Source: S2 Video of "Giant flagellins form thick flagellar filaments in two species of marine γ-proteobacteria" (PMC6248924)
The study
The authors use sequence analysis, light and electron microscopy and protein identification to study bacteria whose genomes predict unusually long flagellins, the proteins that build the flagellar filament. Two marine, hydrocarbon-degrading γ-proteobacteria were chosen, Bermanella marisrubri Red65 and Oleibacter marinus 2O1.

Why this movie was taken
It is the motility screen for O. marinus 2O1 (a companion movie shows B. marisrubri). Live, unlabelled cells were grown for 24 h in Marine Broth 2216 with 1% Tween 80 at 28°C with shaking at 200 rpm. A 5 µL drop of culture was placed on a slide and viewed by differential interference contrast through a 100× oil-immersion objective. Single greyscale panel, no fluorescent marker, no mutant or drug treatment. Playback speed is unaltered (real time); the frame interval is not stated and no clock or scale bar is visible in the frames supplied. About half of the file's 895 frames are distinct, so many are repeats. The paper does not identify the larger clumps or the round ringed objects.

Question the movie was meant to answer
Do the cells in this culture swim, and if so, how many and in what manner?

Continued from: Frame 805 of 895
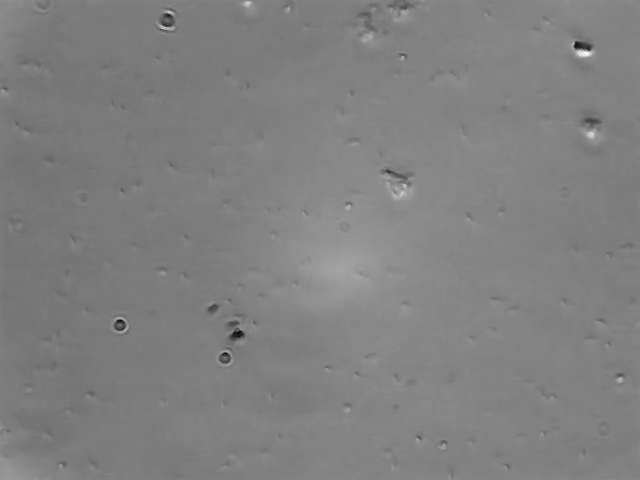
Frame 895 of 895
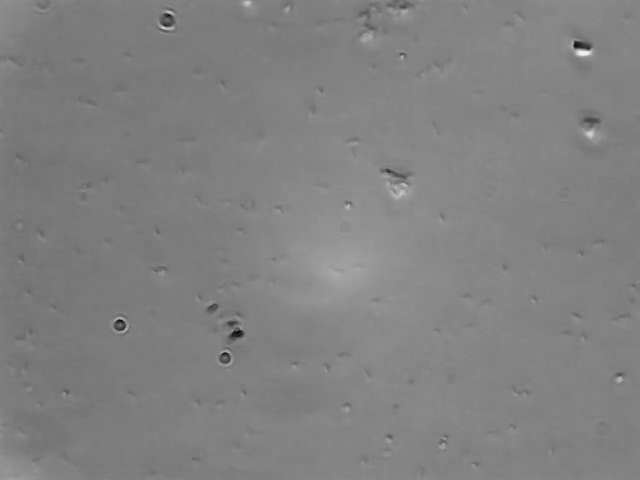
Two *O. marinus* cells end the movie swimming in opposite directions. The small cell beyond the triangular clump travels about six body lengths almost straight across the current, more than twice its neighbours' distance. It shows no net downstream drift, so relative to the liquid it is also pushing slightly upstream, which favours thrust over contact or slower liquid. Meanwhile, from near the bottom of the field below the dark bodies, a fainter, out-of-focus cell runs about five body lengths across the stream the other way, then bends until it is also gaining upstream. A third cell, beyond one of the ringed bodies, slants slowly the same way as the second across its neighbours' drift. It may be a weak swimmer.

Free rods elsewhere still drift two to three body lengths together past glass-bound cells and nearly fixed clumps. Near the bottom, one drifter comes to overlap a bound cell, with no clear capture.

Over the whole movie, only about seven cells swim convincingly or probably, two to four at a time among roughly a hundred free ones. Their runs are often long, with bends, pauses and one clear turn-back. Whether the rest lack filaments or have idle motors cannot be seen here, nor can flagellin length be read from their motion.

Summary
*Oleibacter marinus* cells could propel themselves by turning flagellar filaments with ion-driven motors, but DIC cannot resolve a filament, so thrust must be inferred from sustained movement relative to the liquid. Throughout the movie, most free cells were carried by a current. They moved in one direction, about one body length every 40 frames, and largely kept their spacing. The slide also crept, fastest around frames 215–243, then nearly stopped by frame 351, yet the drift hardly changed, so the liquid itself was flowing. Many other single cells moved only with the clumps and were probably attached to the glass. The round ringed bodies are dirt in the optics, present at the same places in the companion movie.

About seven cells departed from the flow. One near the centre ran upstream, turned back at frames 39–47, paused, and ran again until about frame 500. A second swept a wide arc and bent upstream (frames 7–233). A third crossed almost the whole field, passing along two sets of clumps and a glass-bound cell (frames 75–593 and beyond). A fourth did the same in the later part (frames 511–895). A slower rod slanted across the drift for hundreds of frames (about 41–621), and two more appeared late. Flagellar thrust is the likeliest cause.

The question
Yes, some cells very probably swim, but few: two to four at a time among roughly a hundred free cells. Opposed headings at the same moment among passive drifters (frames 131–233, 511–591, 799–895), a turn-back and pauses argue against flow at another depth. Relative to the liquid, the clear swimmers cover a body length in roughly 6–15 frames, against about 40 for the drift. Their runs are long and gently bending. The movie answers the question well for whether cells swim, and roughly for how many, because fast or out-of-focus cells may be missed. Without a scale or true frame interval, I cannot give an absolute speed. The movie shows neither filaments nor flagellin length, nor why most cells are passive.

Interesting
1. Many single cells stay fixed to the glass while others drift past, which could mean that part of the culture is adhesive. I am fairly sure they are held, but not how. Controlled flow over clean and hydrocarbon-coated glass, with pilus and flagellin mutants, would test the mechanism. Both drifters and swimmers pass bound cells and clumps without lasting capture (frames 303–353, 591–601, 705–767), so cell-to-cell sticking may be weak.

2. One cell runs, turns back within about ten frames, drifts, holds still and runs again (frames 1–500). In other marine bacteria, motor reversal gives run-reverse swimming (PMC12173485), so switching and intermittent motors are plausible here; tethering to the glass could explain the stops. I am confident of the turn and the pauses, not of the cause. Tracking many cells with labelled filaments would decide.

3. Several swimmers end up heading across and somewhat against the current (frames 187–233, 405–567, 767–895). This could be chance, shear near the glass turning the cells, or flow-guided steering (rheotaxis). The slanting rod goes downstream, so confidence is low. Three-dimensional tracking with tracer beads in still and flowing liquid would decide.

4. A loose chain of cells drifts as a unit (frames 403–895), which could reflect incomplete separation after division, or cells held together by matrix or residual Tween. I am moderately sure they move together, but not that they are joined. Membrane and matrix stains, gentle shear and growth without Tween would distinguish these.

